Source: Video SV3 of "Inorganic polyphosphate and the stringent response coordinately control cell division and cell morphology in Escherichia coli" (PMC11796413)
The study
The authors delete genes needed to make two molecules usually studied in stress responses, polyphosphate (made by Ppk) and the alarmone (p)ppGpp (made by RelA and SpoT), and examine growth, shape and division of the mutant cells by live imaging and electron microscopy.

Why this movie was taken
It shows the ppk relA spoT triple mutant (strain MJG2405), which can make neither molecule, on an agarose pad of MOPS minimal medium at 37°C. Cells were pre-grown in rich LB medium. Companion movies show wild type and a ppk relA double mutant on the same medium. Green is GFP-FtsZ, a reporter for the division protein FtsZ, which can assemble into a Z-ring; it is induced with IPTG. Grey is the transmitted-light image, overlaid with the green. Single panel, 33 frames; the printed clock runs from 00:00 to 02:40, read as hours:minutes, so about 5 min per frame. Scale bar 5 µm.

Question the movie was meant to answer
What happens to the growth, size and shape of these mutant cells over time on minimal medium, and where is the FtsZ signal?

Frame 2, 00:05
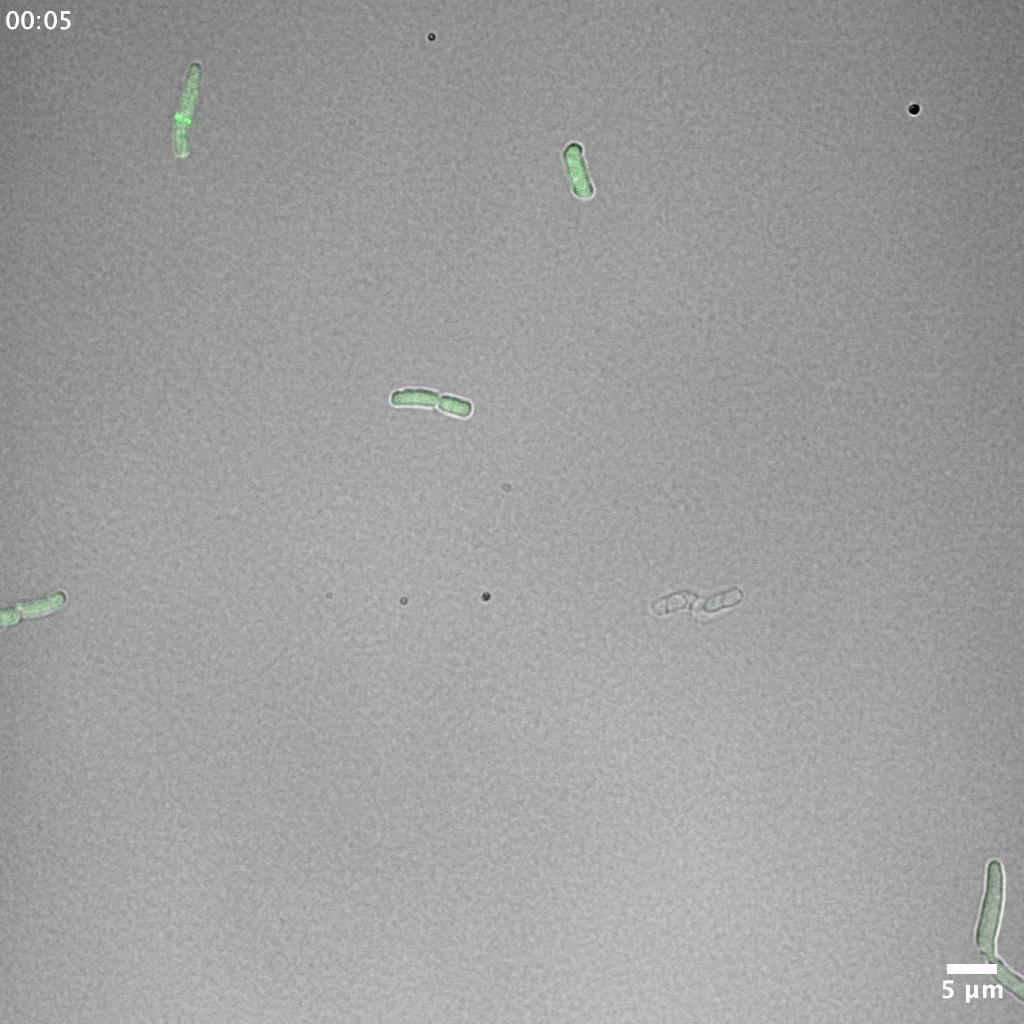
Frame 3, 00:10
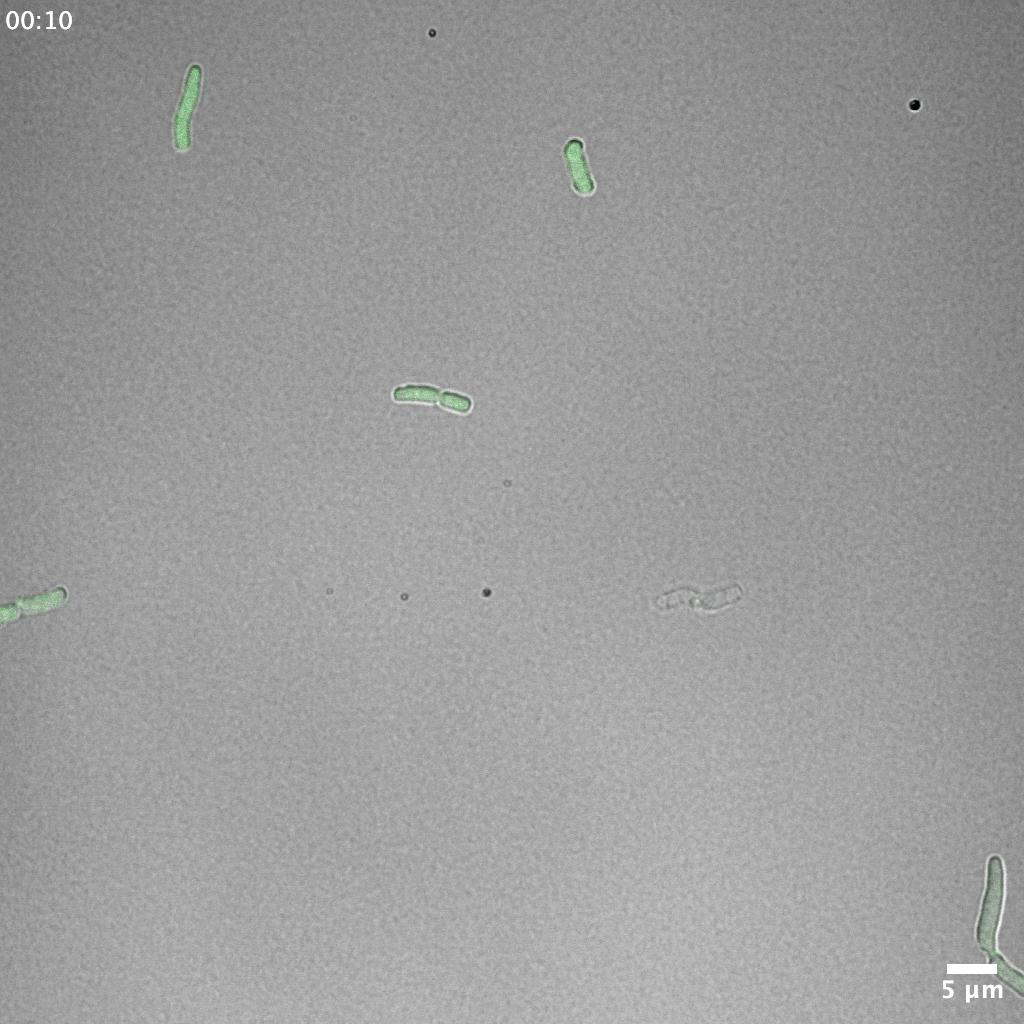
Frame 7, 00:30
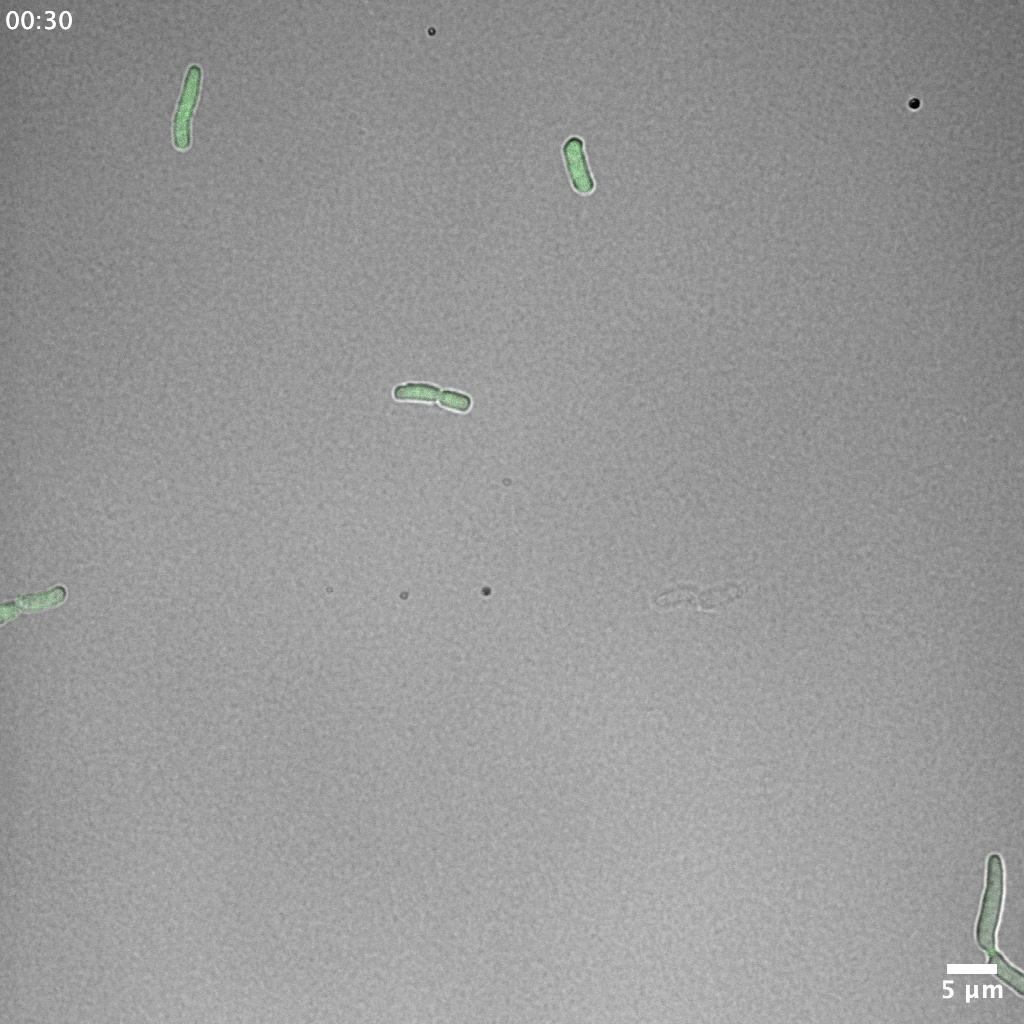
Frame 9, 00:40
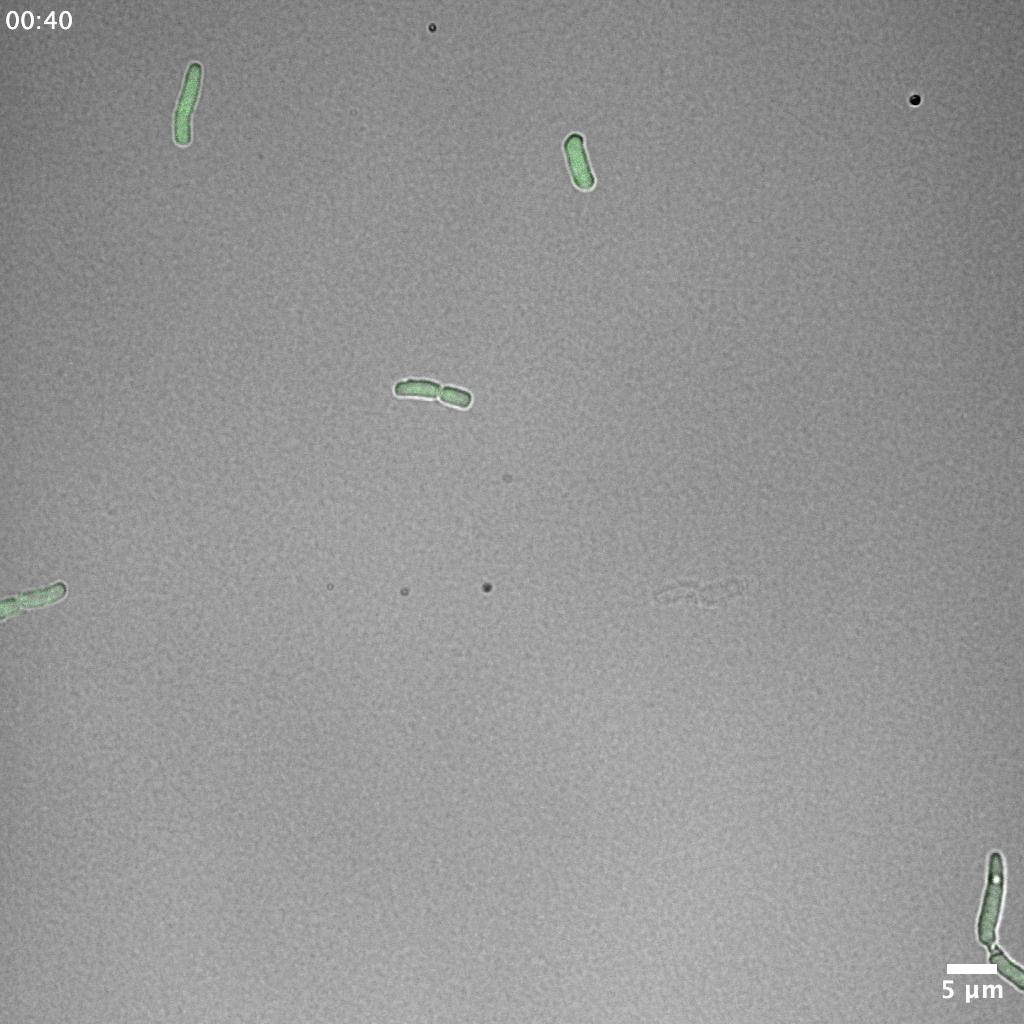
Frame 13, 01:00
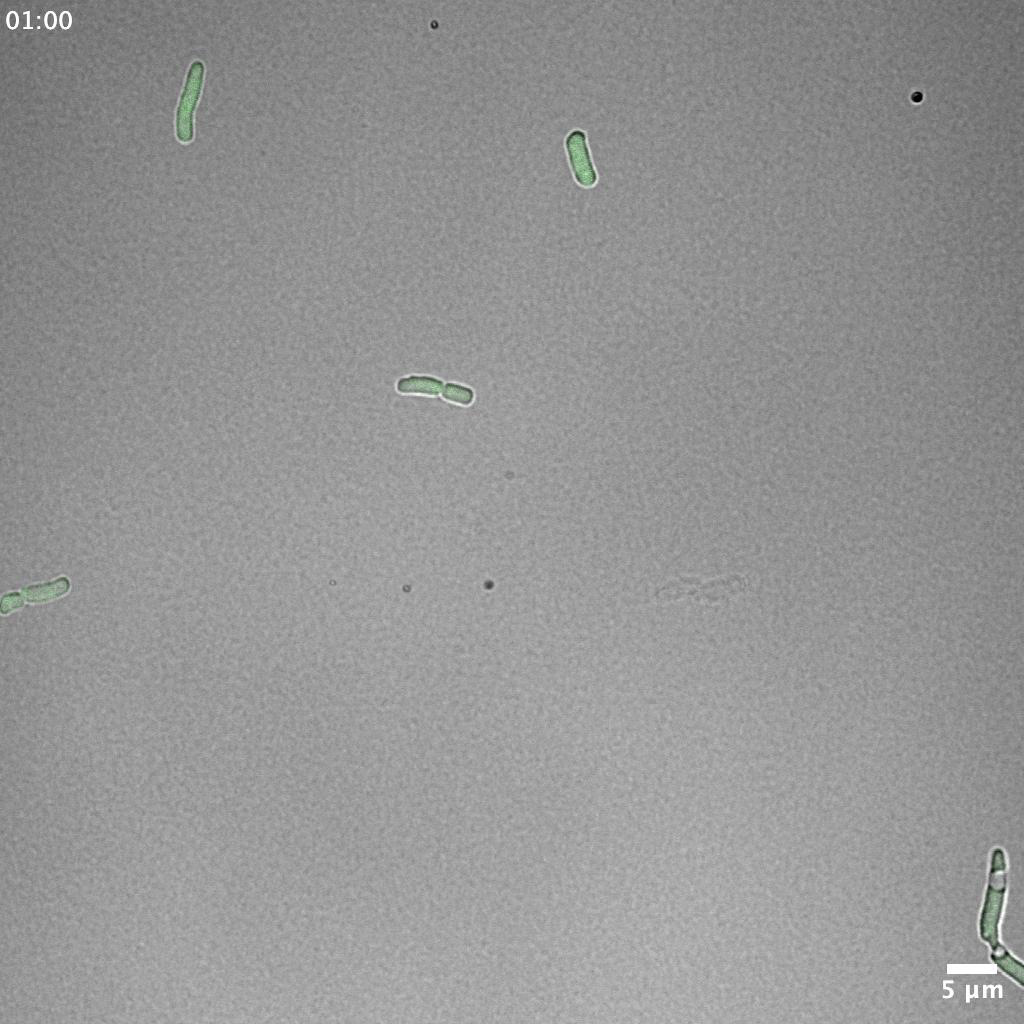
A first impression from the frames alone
Loss of junctional FtsZ, a new polar gap and cytoplasmic darkening occur within one 5-min interval. Seen: through 00:35 the junction holds a GFP-FtsZ focus, which is at its brightest around 00:30. By 00:40 the focus is gone, the junction is a clearer gap, a sharp refractile spot has appeared near the opposite pole of the upper cell, and the cytoplasm looks darker. Other cells do not change in this interval. Inference: events at opposite ends of one cell after more than 30 quiet minutes suggest one abrupt cell-wide or pair-wide trigger, such as membrane depolarisation, ATP/GTP loss or an envelope breach at an incomplete septum, rather than gradual starvation. Established: in other bacteria, dissipating membrane potential delocalises division proteins, so FtsZ loss could report energy collapse. A focus change in this corner could exaggerate the effect, but the gap then keeps growing, so it is not focus alone.

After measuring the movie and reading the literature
FtsZ spot vanishes as cytoplasm suddenly retracts
In one pair of joined mutant bacteria, the cell contents abruptly cleared from two places within one 5-minute frame and the FtsZ spot at their junction vanished, which fits a known kind of water loss (plasmolysis) and does not by itself show an energy collapse.

Three things the interpretation needs cannot be tested here: membrane position, membrane energy, and the order of events inside five minutes. The event itself is real, in 1 of 5 in-focus cells or joined pairs of this movie.

A green FtsZ focus sits at the junction of two long cells, peaking at 00:30. At 00:40 it is gone and does not re-form: junction green drops from 32.9 to 11.5 while cytoplasm stays near 15. In that frame a refractile spot appears below the far pole of the upper cell and a clear triangle opens on the lower-cell side of the junction. Both cells darken. For the upper cell this is the largest darkening step of the movie, -6.5 grey levels, while four other groups change by +0.5 to -1.0. Focus, exposure and bleaching therefore do not explain it.

Some measurements complicate the story. Darkening had begun by frame 8 (-4.0), when summed green also rose 10%, unexplained. The focus was already weak in frame 6, in a file with visible colour compression. "One abrupt interval" fits the voids and focus loss, not necessarily the onset.

The best reading is plasmolysis. The clear zones lose GFP and widen while the rest of the cytoplasm becomes darker and greener. Summed green does not fall across the event, and its later decline, 28%, is no larger than in other cells, 28-45%. That argues against a large breach but not against loss of ions or small solutes. The junctional void opens where the focus had been, so the focus may have gone because cytoplasm withdrew from the septum. This is inference; vacuoles inside the cytoplasm, seen by electron microscopy in this mutant, remain possible.

An energy collapse is untested. Void formation does not imply it: cells plasmolysed by osmotic shock lacked the depolarisation signal of drug-condensed cells. Ring loss may not imply it either: a strong ring in the top-left cell was lost by frame 3 without a void, although focus shifts there.

The paper cites this movie only for arrest and shrinkage, but reports the phenomenon: a void arising within five minutes (Fig 8A) and periplasmic spaces by electron microscopy (Fig 9; Fig S15). The nearest outside work, on antibiotic-induced condensation, describes almost the same optical event. What is left as new is small: one pair losing a standing junctional focus in the same interval as two voids, without excess GFP loss. Sampled frames of four other movies showed no match.

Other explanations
1. Depolarisation or ATP/GTP collapse first, then ring loss and water loss: 20%, untested. For: abrupt, both sisters, darkening begins one frame before the focus goes; PMC8055701 reports a depolarisation-dye signal with membrane damage in drug-condensed cells. Against: that dye signal was absent in cells plasmolysed by osmotic shock, so voids do not imply depolarisation. In the top-left cell a strong ring (max/median 98 and 98 in frames 1-2) drops to 55 in frame 3 without a void; weak evidence, because focus shifts in those frames.
2. Large breach with leakage of protein: under 10%. For: the paper's reading of Fig 8A. Against: green falls 28% from frame 9 to 33, no more than the 28-45% of other groups. A leak of ions or small solutes is not excluded.
3. Focus, exposure or bleaching: under 5% for the event. Other groups show no step, green rises in the cytoplasm while falling at the junction, and voids grow. Slow focus change does sharpen the whole field early, and the frame-6 dip may be focus or compression.
4. Normal end of division, ring dissolving as sisters seal: 20% for focus loss. It does not explain the subpolar void or darkening.
5. Pad drying as trigger: about 10%. Four other groups did not form voids, but cells may differ in sensitivity.
6. Membrane-bounded cytoplasmic vacuoles rather than periplasm: about 15%. Seen by TEM in Fig S14 and S15; a clear zone spanning the cell width favours periplasm.

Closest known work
PMC8055701 (opened by passages) is the nearest outside paper: in E. coli under kanamycin or ciprofloxacin, discrete phase-light regions form over about 1 min after tens of minutes, the inner membrane is retracted, the rest of the cytoplasm is darker and more fluorescent, and most such cells later lyse. Same optical event; different trigger, and the passages read do not concern FtsZ.
PMC11796413 (opened; source): same strain, GFP-free void within 5 min, plasmolysis by TEM. Differs: GFP then vanishes in Fig 8A, and no standing focus is lost with the void.
PMC8386018 (opened by passages): mlaE nlpI E. coli with plasmolysis at the cell tip by electron microscopy; static, no FtsZ in the passages read.
Left as new: one pair in which a standing junctional focus is lost in the same 5-min interval as two voids, with no excess loss of GFP afterwards.
From memory only, untested: starvation-induced cytoplasmic shrinkage, classical plasmolysis bays, and depolarisation delocalising division proteins; checks did not return those papers.

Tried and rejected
Focus, exposure and bleaching: tested on four other groups and by inspecting them; no step and no clear void, though the left cell shows a faint, still green line near its right pole in late frames that I cannot interpret. Control boxes in a check were misplaced and a check failed; neither is used for controls. The automatic pole measure jumped in late frames and was discarded, so no length claim is made. The dark-particle focus check was saturated for one particle and noisy for the other. My first draft said GFP was retained for two hours; the sum in fact falls 28%, so I now say only that it falls no more than in other cells. The top-left ring loss was considered as a clean counterexample and downgraded because focus shifts there. Voids were sought by eye in four other movies, in sampled frames only.

